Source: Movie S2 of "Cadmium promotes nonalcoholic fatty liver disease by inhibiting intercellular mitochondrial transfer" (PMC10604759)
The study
The authors use cultured AML12 cells, a mouse hepatocyte line, and mouse liver to ask whether mitochondria move between liver cells, and whether cadmium affects this and lipid accumulation.

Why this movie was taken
It is one of two live-imaging movies cited together at the start of the results. AML12 cells were transiently transfected with pCMV-Mito-AT1.03, which encodes an ATP indicator protein carrying a mitochondrial localization signal; here it serves as a fluorescent mitochondrial marker (shown in green). Only cells expressing the plasmid are expected to be visible. About 12 h after transfection the cells were checked by fluorescence microscopy, then moved to a live-cell workstation (Zeiss AXIO Observer 7). Single panel, one channel. No clock, scale bar or label is visible in the supplied frames, and frame interval and duration are not given. The caption does not say how Movie S2 differs from Movie S1, nor whether these cells received cadmium (5 µM for 6 h is given for the related figure).

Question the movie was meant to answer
How do the labelled mitochondria behave over time within and between neighbouring hepatocytes, and do any pass from one cell to another?

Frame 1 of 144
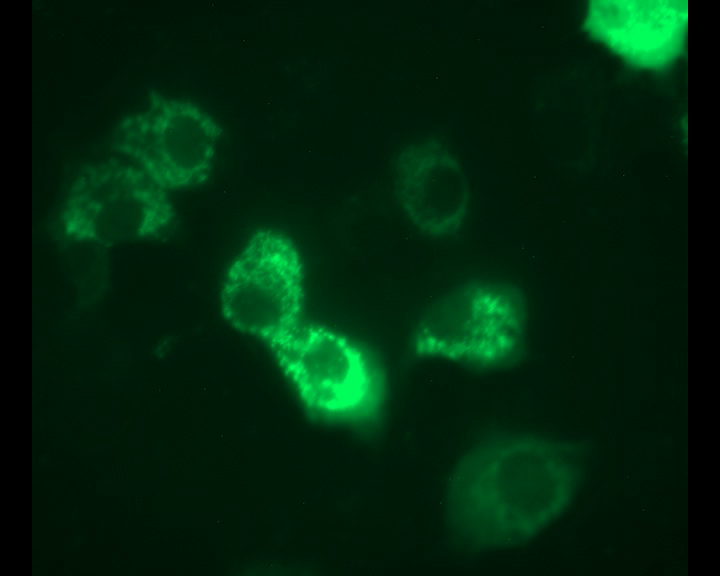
These are AML12 hepatocytes whose mitochondria carry Mito-AT1.03. Hepatocytes pack in many mitochondria to power metabolism and burn fatty acids; motors move them along microtubules, while fusion and fission reshape them. The experiment asks whether some also cross into a neighbour, which in other cell types can occur through thin membrane tubes, cell contacts or released vesicles.

At the start, the mitochondria crowd around the nuclei, which stand out as dark ovals because they exclude the marker. Most look like short grains or a tight mesh, although overlap in these rounded cells could hide longer tubules. Transfected cells differ greatly in brightness, probably from plasmid dose; a single channel cannot read this as ATP level. The hazy signal in the brightest cells and the large lower one may be mistargeted sensor or out-of-focus mitochondria.

The central pair matters most: their mitochondria reach a narrow junction and look almost continuous across it. This could be close contact, overlap, an open bridge or incompletely separated daughters. Because both cells are labelled, crossing would have to be followed organelle by organelle. A small labelled patch lies apart from the pair, perhaps in a thin process, an unlabelled cell or a shed fragment. No transfer is shown yet.

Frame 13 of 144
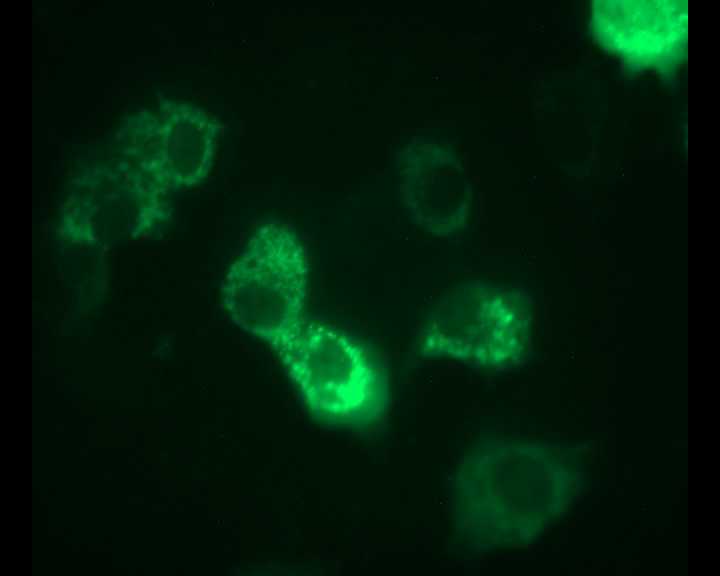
The hepatocytes are remodelling their shape and carrying their mitochondria with them, but no organelle can be followed from one cell into another. The clearest change is in the far-left pair: the dark gap between their mitochondrial networks gradually fills until the border is hard to place, while the upper cell's nucleus narrows. Probably the cells are pressing together or sliding over each other; overlap in this widefield view would look the same as mixing, so this is a candidate contact site, not transfer.

In the central pair the junction persists, with mitochondria still packed on both sides and no clear net flow. The upper cell lengthens slightly away from its partner, and its mitochondria form a finer mesh. The very bright cell at the edge pushes out short, pointed protrusions, probably driven by actin.

The marker dims in several cells, especially the central pair; bleaching or a focus change is as likely as falling ATP. The detached patch stays in place and fades, giving no sign of directed transport.

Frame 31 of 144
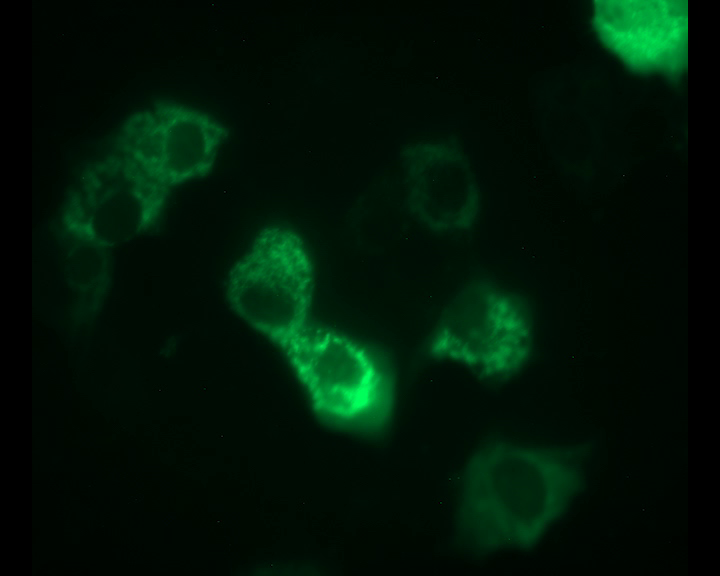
The hepatocytes keep rearranging their mitochondria internally, and no organelle can be traced across a cell border. In the upper far-left cell, grains give way to longer threads and loops, as fusion or alignment along microtubules would produce; sharper focus could add to this. In the lower central cell the dense mass beside the nucleus loosens into an arc, and in the neighbour to its right coarse clumps become a finer mesh, probably through motor-driven spreading.

The central junction stays narrow and filled with mitochondria, without visible net flow. The upper partner's nucleus now lies flatter above it, perhaps squeezed by the changing cell shape.

The faint area below the far-left pair now shows a nucleus ringed by weak marker, so it is a third, dimly labelled cell. Its signal rises by roughly a quarter while its labelled neighbour dims. Received mitochondria would raise it too, but the gain is smooth and no grain is seen entering, so continued plasmid expression is likelier, with better focus possibly helping. The bright edge cell has withdrawn most of its points, typical of transient actin protrusions. The detached patch persists, so its earlier fading was not loss.

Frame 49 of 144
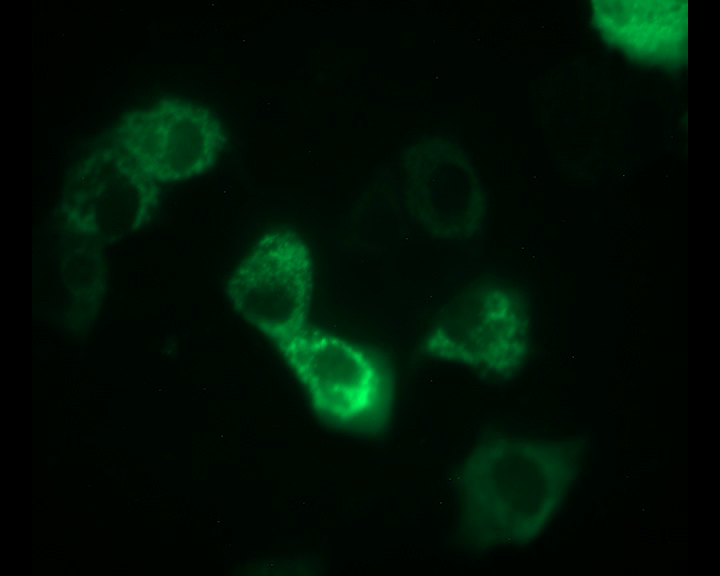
The labelled hepatocytes keep reshaping their mitochondrial networks, and again no organelle can be followed across a border. In the cell to the right of the central pair, clumped mitochondria gradually arrange into a ring around a dark centre beside the nucleus. They may be wrapping a lipid droplet or vacuole, or forming a curved bundle; without a lipid stain these cannot be separated.

In the far-left pair, the upper cell rounds up and draws in its pointed corner, gathering its mitochondria around the nucleus, while its neighbour's nucleus narrows. The border between them becomes easier to place again, which favours reversible overlap over the mixing of mitochondria considered earlier. The dim cell above the ring-bearing one also smooths into an oval, probably through cortical actin tension.

The central junction stays filled without visible net flow. The detached patch shrinks to a compact spot but does not travel. A weakly labelled cell mostly outside the field, present at its edge since the start, spreads slightly further into view.

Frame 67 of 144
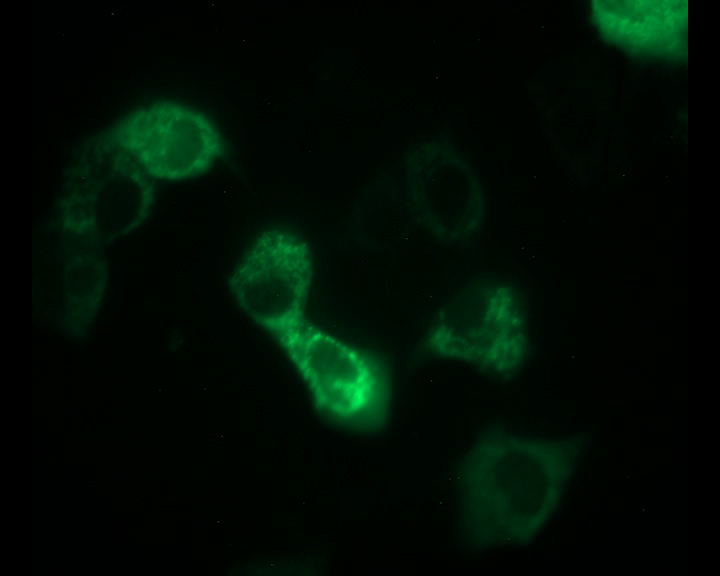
The hepatocytes are still rearranging mitochondria within their own borders, with no traceable crossing. In the cell right of the central pair, the mitochondrial ring opens and its strands realign as roughly parallel bundles beside the nucleus. This weakens the idea that it wrapped a stable lipid droplet and favours a curved bundle, probably redrawn by motors along microtubules, though a moving droplet remains possible.

The upper far-left cell smooths into a spindle shape and its mitochondria look more blurred. Its total marker signal rises by about 15% while its neighbours dim. Thickening could blur the network but would mainly redistribute light, so the cell probably also holds more sensor, or sensor that shines brighter. At the corner facing the central pair a faint veil narrows into a thin process, as a withdrawing cell edge leaves a retraction fibre; an early tube is possible, but it shows no discrete mitochondria and no visible contact with another labelled cell.

The central junction stays filled, without visible net flow, while grains line up along the lower partner's nucleus. The detached patch creeps toward the upper central partner by about a fifth of a nuclear width, perhaps carried by a cell we cannot see. A very faint cell beside the dim oval one becomes easier to see, another reminder that weakly labelled cells need not be recipients.

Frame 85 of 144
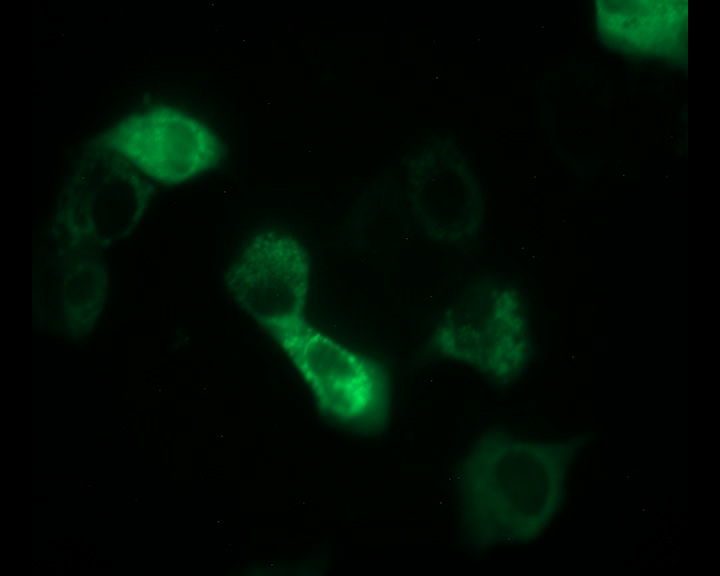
The hepatocytes keep redistributing mitochondria inside their own borders, with no traceable crossing. The upper far-left cell changes most: its grains and threads gradually blend into a smooth haze that also brightens over the nucleus, while its ends draw into points. Its total signal climbs by nearly a fifth although its outlined area barely changes. Stacking of mitochondria in a thicker cell could blur the network but should not add light, so sensor that is made but not imported, or that escapes from mitochondria, becomes a serious possibility; a change in the sensor's own brightness is another. None of these by itself proves mitochondrial damage. Its thin process stays faint, then is barely detectable at the end, without delivering visible mitochondria or reaching another labelled cell. That favours a retraction fibre or transient protrusion over a stable tube, although defocus could hide it.

Its lower neighbour shows more distinct threads and loops beside the nucleus. The dim third cell below brightens smoothly by about a quarter, with no grain seen crossing into it. In the cell right of the central pair, the parallel bundles loosen into clumps and a mesh below the nucleus, so that alignment was temporary. The central junction stays filled without visible net flow, while the upper partner's marker dims further. The detached patch creeps slightly further toward the upper partner as it fades.

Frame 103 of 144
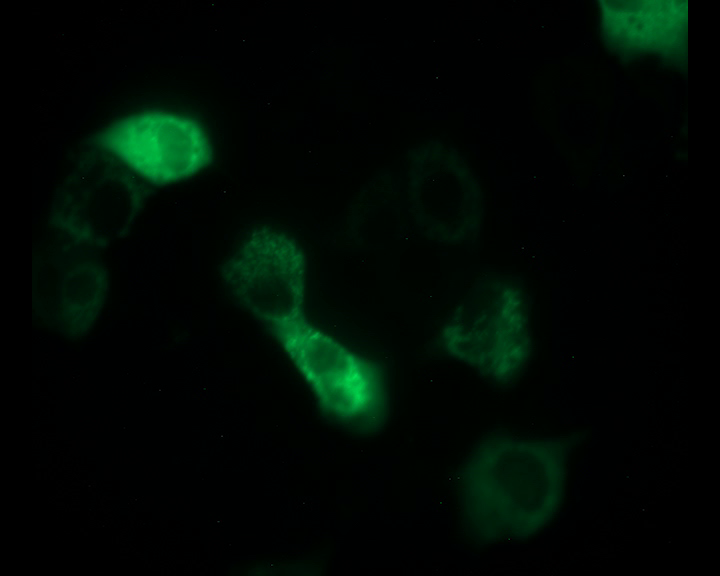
The hepatocytes keep rearranging mitochondria within their own borders, and none can be traced into a neighbour. In the cell right of the central pair, clumps give way to short, slanting threads beside the nucleus. Its mitochondria thus shift repeatedly between clumped and aligned states, probably through motor-driven movement, with fusion or sharper focus also possible.

The upper far-left cell draws in the tip facing the central pair and becomes more compact. Its haze brightens, densest beside the nucleus, while most other cells dim. Its total light rises by about 13% as its area shrinks, so compaction or stacking alone does not explain the gain; continued sensor production with poor import, or a change in the sensor's brightness, would.

In the central pair, the lower partner's nucleus loses contrast as haze covers it, so its sensor may also be becoming more diffuse, or its mitochondria may be overlying the nucleus. Its bright mass encloses more clearly a second, smaller dark area below the nucleus, perhaps a vacuole, a lipid droplet or a gap between bundles. The upper partner shifts slightly away, yet the junction stays labelled, which suggests the cells remain attached without showing an open bridge. The detached patch fades almost from view without travelling.

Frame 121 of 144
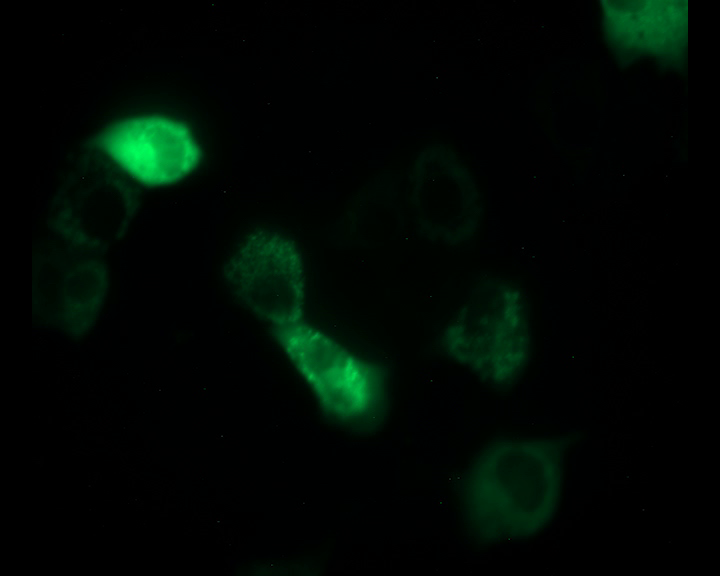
The hepatocytes keep reshaping their mitochondrial networks within their own borders, and none can be followed into a neighbour. In the central pair, the upper partner's rounded lower end presses toward the junction. A thin rim of marker now outlines that end, with the waist narrower and the step to its brighter partner sharper. This favours two bordering networks over freely mixing ones, although a narrow bridge could still be hidden. In the lower partner, streaky bundles gather beside the small dark area, which keeps its place, so a vacuole or droplet remains as plausible as a gap between bundles. Its nucleus stays veiled by haze.

The upper far-left cell keeps drawing in its side facing the central pair, and its signal steadily brightens on the opposite side of the nucleus. Mitochondria may crowd there as the cell contracts, but the cell's total light again rises by about 14%, which contraction alone would not give; extra, poorly imported sensor or brighter sensor fits better.

In the cell right of the central pair, slanting threads give way to grains and a dense strip along the far edge. Fission, rearrangement or loss of focus could each explain this.

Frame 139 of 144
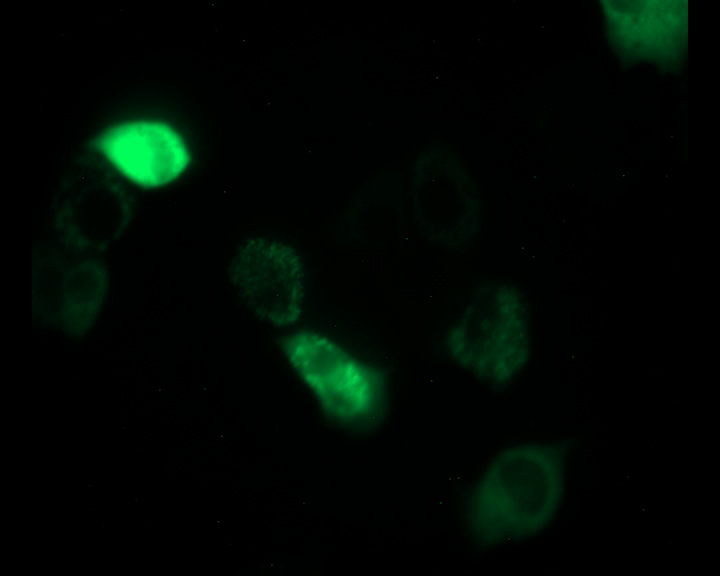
The central pair's mitochondrial networks separate, and the upper partner abruptly loses part of its diffuse marker at the same moment. Between frames 129 and 135 its haze drops by about a quarter, and the signal over its nucleus by about a third, while its mitochondrial grains stay as bright and stand out more sharply. Its neighbours show no such step, so bleaching or focus is an unlikely cause. Leakage of soluble sensor through a damaged plasma membrane is the likeliest explanation, perhaps from cell injury or a torn attachment; no death marker tests this. A weakly labelled cell at the edge of the field also loses about half its signal in a single step, just before, so the upper partner is not alone.

A dark gap opens across the waist during the same frames. Part of the waist thus vanishes because the haze is lost; afterwards the lower partner's narrow end withdraws and widens the gap, while the upper partner keeps its curved rim of mitochondria and shrinks. No grain is seen crossing or stranded between them. This argues against a lasting mitochondria-filled bridge and for two bordering networks, but an unlabelled membrane link or earlier unseen exchange cannot be excluded.

The upper far-left cell becomes still more compact and its marker brightens until the area beside the nucleus loses all detail, partly because the display saturates. Most neighbours stay level or dim, so the change belongs to that cell, and no transfer to its dim lower neighbour is visible.

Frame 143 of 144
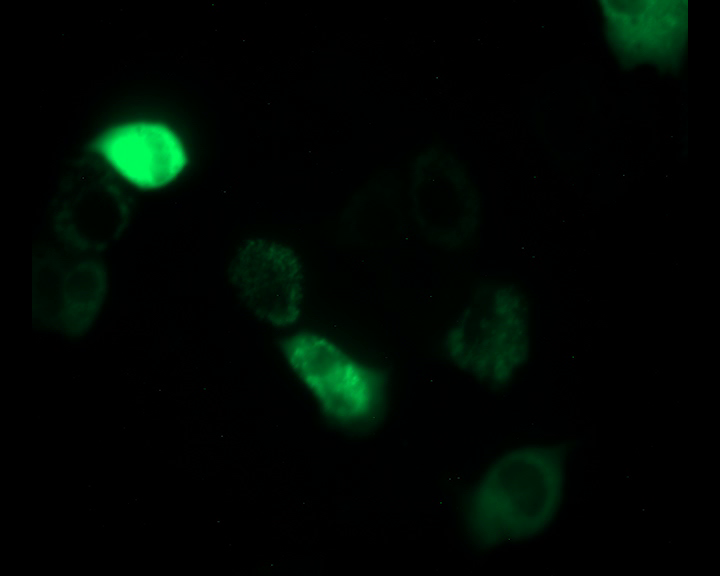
The hepatocytes change very little over this last short interval. The central pair stays apart: the dark gap neither closes nor clearly widens, the upper partner keeps its curved rim of mitochondria, and no labelled strand or grain spans the space. Its diffuse haze does not return either, so both the separation and the loss of soluble marker are more than a momentary flicker, although unlabelled membrane could still join the cells.

The upper far-left cell draws in its tip facing the pair very slightly, continuing its slow contraction. Its mitochondrial signal stays too dense to resolve, while its dim lower neighbour keeps a sparse ring of mitochondria around the nucleus without visible gain, so nothing suggests delivery across their contact.

Across the movie, these cells repeatedly redistribute mitochondria internally and change their contacts, and some probably become unwell late on, but no organelle can be followed into a neighbour. Transfer is not ruled out: unlabelled cells are invisible, and small or rapid crossings between labelled cells could be missed in one channel.

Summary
AML12 hepatocytes pack mitochondria around their nuclei to supply ATP and burn fatty acids. Motors, fusion and fission, which this movie cannot separate, probably reshape these networks while actin changes the cells' outlines. No frame interval is given, so times are frame numbers; each image is shown twice, so the 144 frames hold 72 time points.

At frame 1, grains and mesh surround dark nuclei, and the central pair's networks meet at a narrow junction. By frame 31, the upper far-left cell shows threads and loops, and its border with its neighbour is blurred by contact or overlap. In the cell right of the central pair, clumps become a ring (49), bundles (67), clumps and mesh (85), short threads (103), then grains (121).

From about frame 49, the upper far-left cell gains signal, becomes diffuse by 85, then shrinks; its total light roughly doubles by 143 while most other cells dim, probably partly through bleaching. The central junction sharpens by 121. Between 129 and 135 the upper partner abruptly loses part of its diffuse marker but keeps its grains, and a dark gap opens that persists to 143.

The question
The movie answers this partly. It shows clearly that labelled mitochondria rearrange within cells (frames 31 to 121) and that networks in neighbouring cells can meet and part. It does not demonstrate transfer: no organelle could be followed across a border. The central junction was the best candidate, but it showed no visible net flow, a sharper step in brightness at 121, and separation from about 131, which coincides with probable leakage from one partner. The far-left contact (13 to 31) could be overlap. The dim third cell below that pair roughly doubles in signal by 85, but smoothly and without visible arrivals, so continued expression is likelier than transfer. Transfer is not excluded, because neighbours carry the same marker, unlabelled cells are invisible, and small or brief crossings could be missed. Treatment is unstated, so the movie says nothing about cadmium's effect.

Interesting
1. The upper far-left cell brightens, even over its nucleus, and then shrinks (49 to 143). Thickening alone would not double its light. It could be accumulating unimported sensor, perhaps under stress, or its sensor could be shining brighter. The change is certain, the cause is not. Z-stacks with a cytosolic marker, a membrane-potential dye and a death marker would separate these; ratiometric FRET would test ATP.

2. The central pair separates as the upper partner loses haze but not grains (129 to 135), and an edge cell also fades abruptly (127 to 129). In the companion movie, one cell loses its haze in a single step and keeps its grains. I think the plasma membrane leaks, and am moderately sure; a torn attachment is possible. Cadmium, transfection stress or imaging light could each contribute; blue light is known to generate reactive oxygen in cells (PMC8718804). A dead-cell dye, a membrane dye, an unilluminated control and a photoactivatable mitochondrial tag in one partner would show whether the cell died and whether anything crossed.

3. Mitochondria in the cell right of the pair alternate between clumped and aligned states (49 to 121). This suggests reversible, cytoskeleton-guided organization. I am moderately sure, because focus drift contributes. Imaging microtubules and lipid droplets in three dimensions, with and without nocodazole, would test it.

